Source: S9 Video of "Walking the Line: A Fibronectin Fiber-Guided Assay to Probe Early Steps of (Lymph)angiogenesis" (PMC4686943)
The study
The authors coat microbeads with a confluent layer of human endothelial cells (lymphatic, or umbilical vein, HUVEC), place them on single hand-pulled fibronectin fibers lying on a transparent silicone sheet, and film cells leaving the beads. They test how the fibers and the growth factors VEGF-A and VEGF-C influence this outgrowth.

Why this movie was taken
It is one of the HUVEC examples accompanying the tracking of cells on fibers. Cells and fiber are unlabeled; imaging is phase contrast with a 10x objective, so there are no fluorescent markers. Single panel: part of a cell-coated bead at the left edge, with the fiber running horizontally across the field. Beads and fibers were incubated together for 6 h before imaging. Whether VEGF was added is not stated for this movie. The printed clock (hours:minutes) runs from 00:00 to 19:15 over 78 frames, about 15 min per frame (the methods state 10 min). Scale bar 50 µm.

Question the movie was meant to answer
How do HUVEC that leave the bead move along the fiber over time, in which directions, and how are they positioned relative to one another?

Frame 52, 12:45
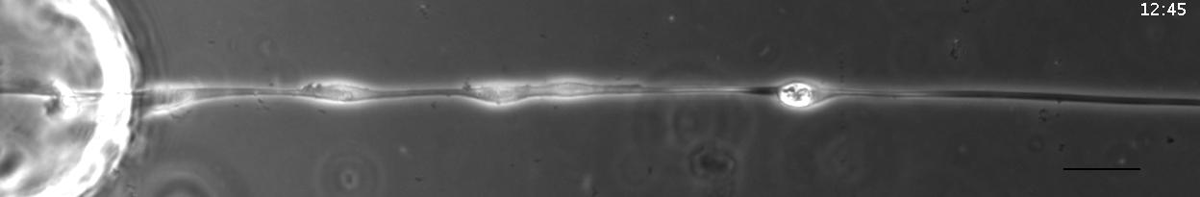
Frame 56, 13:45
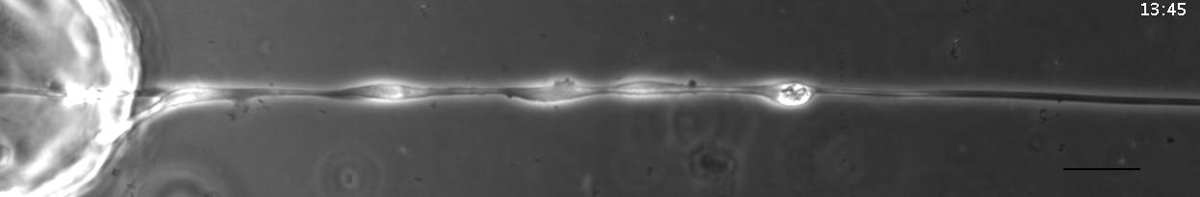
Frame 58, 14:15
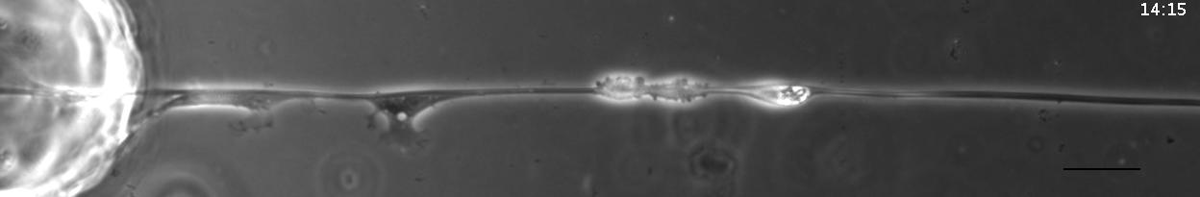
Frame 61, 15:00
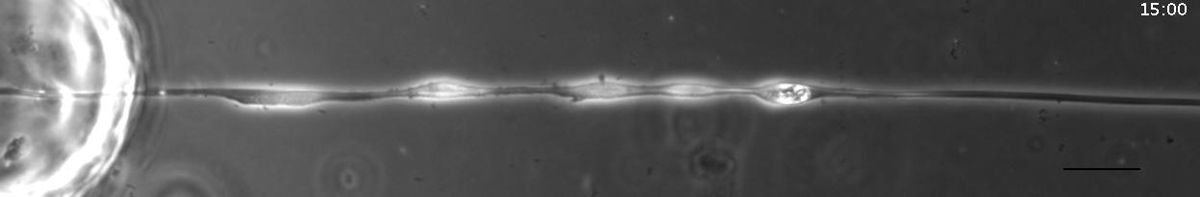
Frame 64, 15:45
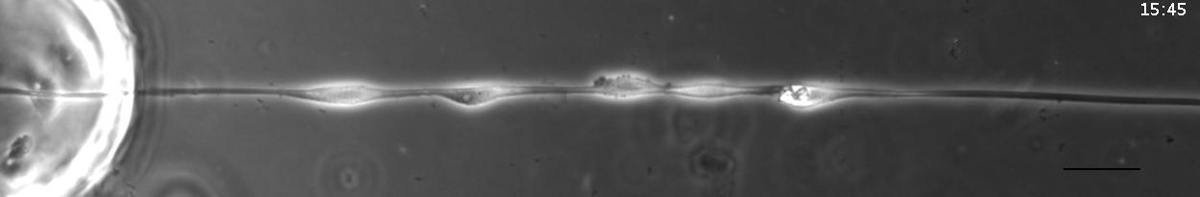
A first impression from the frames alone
The same obstacle holds successive cells for very different times, and release follows arrival of a neighbour. Seen: the first arrival rounds up at the body at 12:45 and rocks around it until about 17:15. A bulge then leaves at close to 100 µm/h, within about 30 min of the second cell abutting or overlapping it. The next cell clears the body in well under an hour. The third balls up there from about 18:00 to 18:15 and is only sliding past as the fourth arrives by 19:15. The body and adjoining dark thickening never move. Inference: a neighbour arriving from behind may repolarise, push or displace a held cell. This would differ from the catch-ups on open fiber, where contact usually stalled the follower and did not speed up the leader. Two coincidences cannot exclude chance or a surface conditioned by the first cell.

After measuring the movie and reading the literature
Cells linger at debris; neighbour-triggered release not shown
On one protein fiber, the first blood-vessel cell lingered about 4.5 hours at a fixed lump and left as the cell behind slid onto it, but the two had already touched hours earlier, and in a sister movie two of two lone cells passed a similar lump without a neighbour, so the idea that neighbours free held cells is not established.

The decisive tests, removing the follower or comparing lone and followed cells at the same lump, cannot be run on these movies. The one test available, whether first contact frees the held cell, went against prompt release (0 of 1). Cause is therefore untested.

A train of endothelial cells creeps along a fibronectin fiber and meets a bright, immobile lump. Three cells reach it with unequal stays: about 4.5 h, about 45 min, and at least 1.25 h until the film ends. That part of the first reader's observation holds. 'Held' is loose, though: the first cell is beyond the lump within 30 min, returns to the near side, and goes forward again before leaving. A passive block would not allow this. It looks like lingering at a sticky or irregular place, which is inference.

In 2 of 2 cases, one incomplete, a forward shift follows within 15-30 min of the next cell's body arriving. Against this, the outlines of the first two cells had met at 14:30 and again from 16:00-16:15, while departure came at 17:00-17:30. The front advance at 16:45, before body overlap, only equals an earlier excursion and decides nothing. The second cell's passage always had a follower behind it and cannot discriminate; once across, it crawled at about 24 µm/h.

The reader said contact on open fiber did not speed up the leader. The front bulge does move faster afterwards (about 63 against 32 µm/h), but the two cells are fused in between and may have swapped, and the tip never stopped. I draw nothing from it.

S5 is a partial comparison. Two of two lone cells pass a fixed body, 79 and 94 µm in 45 min, with no follower. Later a cell occupies it for about 5.5 h although a follower overlaps it and turns back, and cells then move backwards. An earlier crowded event there could fit neighbour-driven departure, but identities are lost. That body lies mostly beside the fiber, so it may not hold cells in the same way. In S4 a leader pauses by a speck and restarts with its follower's bulge far behind, weakly contrary. A lone S8 cell reverses on clean fiber.

The paper reports no obstacle events in its text or in Figs 3, 4, 6, 7 or S6 Fig, but argues that trailing cells discourage backward movement. The nearest opened work is neural crest cells slowing and then repolarising on contact along lines. What remains new is a two-event anecdote. Intermittent motility plus coincidence is likeliest (60%); contact-driven restart remains possible (25%).

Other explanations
(1) Contact-driven release by repolarisation (about 25%). For: 2 of 2 shifts follow body overlap/merging (frames 69-71 and 76-77); in S5 a cell from the right sits at the body, is met from the left at 73-75, and a cell then leaves to the right by 76-82, which could fit but identities are lost. Against: 0 of 1 prompt release at first contact (frame 59); re-contact at 65-66 leads departure by 0.75-1.25 h; a cell occupies the S5 body from about frame 85 to 107 although a follower overlaps at 88-93 and turns back, and cells then move LEFT at 108-110.
(2) Mechanical push (about 5%). Against: cell 1's peak stays 812-815 over frames 64-67 while cell 2 creeps up.
(3) Surface conditioned by the first cell (about 5%). Cell 2 fits; cell 3 staying at least 1.25 h does not.
(4) Identity swap at the body: would need about 125 px (82 µm) in 15 min between 70 and 71; unlikely. On open fiber at 35-41 a swap is NOT excluded, so 'first cell' at the body may be either of the first two to leave the bead.
(5) Artefact: best-focus z-plane chosen per time point, but bulge shifts of 40 px exceed halo changes and dust is stable to 1 px. Contact is judged from phase outlines; thin processes below threshold are invisible.

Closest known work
Nearest opened: PMC3773336 (opened, passages). Neural crest cells on lines slow at contact, then accelerate and repolarise away. Same: contact followed by movement away in one dimension. Differs: emphasises head-to-head collisions, other cell type, no obstacle.
PMC5161303 (opened, passages): model of collisions on stripes; reversal, sticking, walk-past, chaining, and cites trains of NRK-52E cells. Differs: simulation, no held cell.
PMC4686943 (opened; source): same movie; trailing cells disfavour backward leader motion; no obstacle.
Not opened, openings only: PMC7213982 (contact following in Dictyostelium), PMC8110786 (endothelial leader-follower VE-cadherin junctions), PMC9376816 (nuclei bypassing slender obstacles).
Left as new: only the anecdote that 2 of 2 forward shifts at a lump followed arrival of a follower's body. No such report came up in 7 searches of openly licensed titles and abstracts, which cannot prove absence.

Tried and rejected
Crops in checks and the kymograph in a check were placed too low; redone in checks. Body tracking after frame 50 unreliable. The claim that the leader stopped on open fiber and then doubled speed was checked and withdrawn: fused bulges, tip advancing, walk-past possible. Gap threshold scan: closure at 59 robust for thresholds 6-13 (13 px gap at 16); frames 60-64 threshold-dependent; values at 69-70 pick up the gap between cells 2 and 3. S4 leader pause (1004-1018 px, frames 48-57; restart with follower bulge at 834-857 px) is weak: fiber at crop edge, small speck, thin process not excluded. S5 identities after frame 70 cannot be followed through overlaps, so no dwell statistic. No permutation test attempted: 2 events are too few. Positions are phase-contrast bulges, not nuclei.

